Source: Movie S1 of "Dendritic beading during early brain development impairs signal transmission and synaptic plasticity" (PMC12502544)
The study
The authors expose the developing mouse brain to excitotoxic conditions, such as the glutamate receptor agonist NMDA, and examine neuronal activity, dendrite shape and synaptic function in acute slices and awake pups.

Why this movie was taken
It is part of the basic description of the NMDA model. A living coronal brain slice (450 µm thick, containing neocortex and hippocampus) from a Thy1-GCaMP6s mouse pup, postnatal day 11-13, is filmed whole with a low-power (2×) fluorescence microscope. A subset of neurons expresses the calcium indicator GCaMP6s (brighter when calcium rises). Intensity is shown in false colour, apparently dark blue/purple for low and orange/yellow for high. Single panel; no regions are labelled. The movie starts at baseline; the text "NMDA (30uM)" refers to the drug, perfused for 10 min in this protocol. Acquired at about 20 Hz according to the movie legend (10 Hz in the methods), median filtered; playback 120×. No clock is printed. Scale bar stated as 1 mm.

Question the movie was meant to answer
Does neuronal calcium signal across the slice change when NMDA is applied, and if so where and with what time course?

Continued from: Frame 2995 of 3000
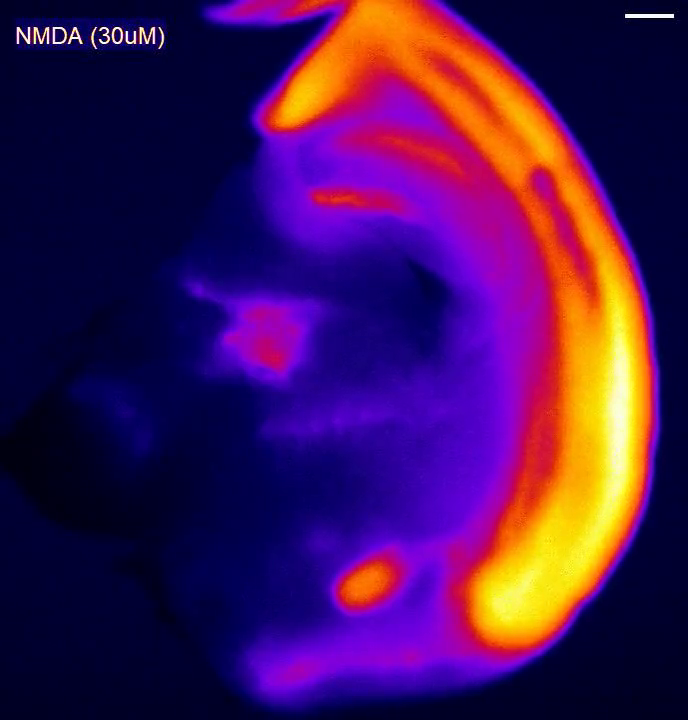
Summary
Neurons admit calcium through NMDA receptors when agonist is bound and depolarization lifts the magnesium block, while pumps and exchangers clear it. Before the label, CA1 fired seven synchronous bursts (frames 76-573) and dorsomedial cortex two (216, 396), all cleared. If the label spans the stated 10 min, one minute is about 240 frames, and CA1 burst at about 0.05 per second, close to the 0.04 reported in second-week slices (PMC7186407). A brightness step at the label suggests a restarted recording. A lateral cortical burst followed (606-670), then only sparse, cleared events for 3-4 min. From about 1466 CA1 loaded steadily while dorsomedial cortex burst ever faster, from about 25 to 10 frames apart, until bursts merged into a sustained rise near 1830. Lateral cortex burst at 1615, 1711 and 1861, then loaded with the rest of the mantle. A dentate front ran from lateral to medial from about 2100. Cortex reached its plateau at about 2250-2350, dorsal parts first; a second rise (2440-2510) was followed by a decline sweeping ventrally to the end. Probably entry outpaced clearance once depolarization and unblocking reinforced each other.

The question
Yes: after NMDA, neuronal calcium first shows faster synchronous bursts and then a strong, lasting rise, most in neocortex, less in CA1, the dentate band, the deep oval, a probable thalamic patch and the ventral edge. Frames 1 and 985 show near-resting calcium, 1609 the early CA1 and dorsomedial response, 2185 widespread loading, and 2995 persistence. The striated axon band keeps constant contrast against its surroundings from 1500 on, arguing against a lamp change. The movie answers where and when clearly for this slice, but only partly establishes NMDA as the cause: it has no vehicle, receptor-blocker or washout test, bursts preceded the label, and the restart may hide a gap. Absolute amplitude is uncertain because of display saturation, possible GCaMP6s saturation, scattered light and uneven expression. Minutes are inferred. The slice would be about 13 mm tall by the printed bar, too large for a mouse hemisphere, so I would not trust distances.

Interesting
First, dorsomedial bursts accelerated and merged into a sustained rise (1466-1830), while CA1 climbed without comparable bursts. Inhibition, recurrent wiring or drug access could differ. The pattern is clear, the mechanism a guess; bursts closer than the sampling would be blurred. Patch recordings during NMDA, with AMPA receptors or sodium channels blocked, would separate network firing from direct entry.

Second, the dentate band was recruited late, laterally first and then toward the midline (2100-2750). Neighbouring neurons may depolarize one another through potassium or glutamate, or drug access may be graded. I am fairly sure of the order, not the cause. Potassium electrodes, glutamate imaging and reversed perfusion flow could tell.

Third, during continued NMDA a second rise in dorsolateral cortex was followed by a fall that swept ventrally (2440-2900). It could be a spreading depolarization with receptor desensitization behind it, or a wave of swelling. The deep-layer peak moved at about 2-5 mm per min, allowing for the doubtful scale; spreading depolarization in cortex travels at 2-9 (PMC5602748). The sweep is clear, its cause uncertain. Potential and light-scattering recordings, with a calcium-insensitive fluorophore as control, would test this.

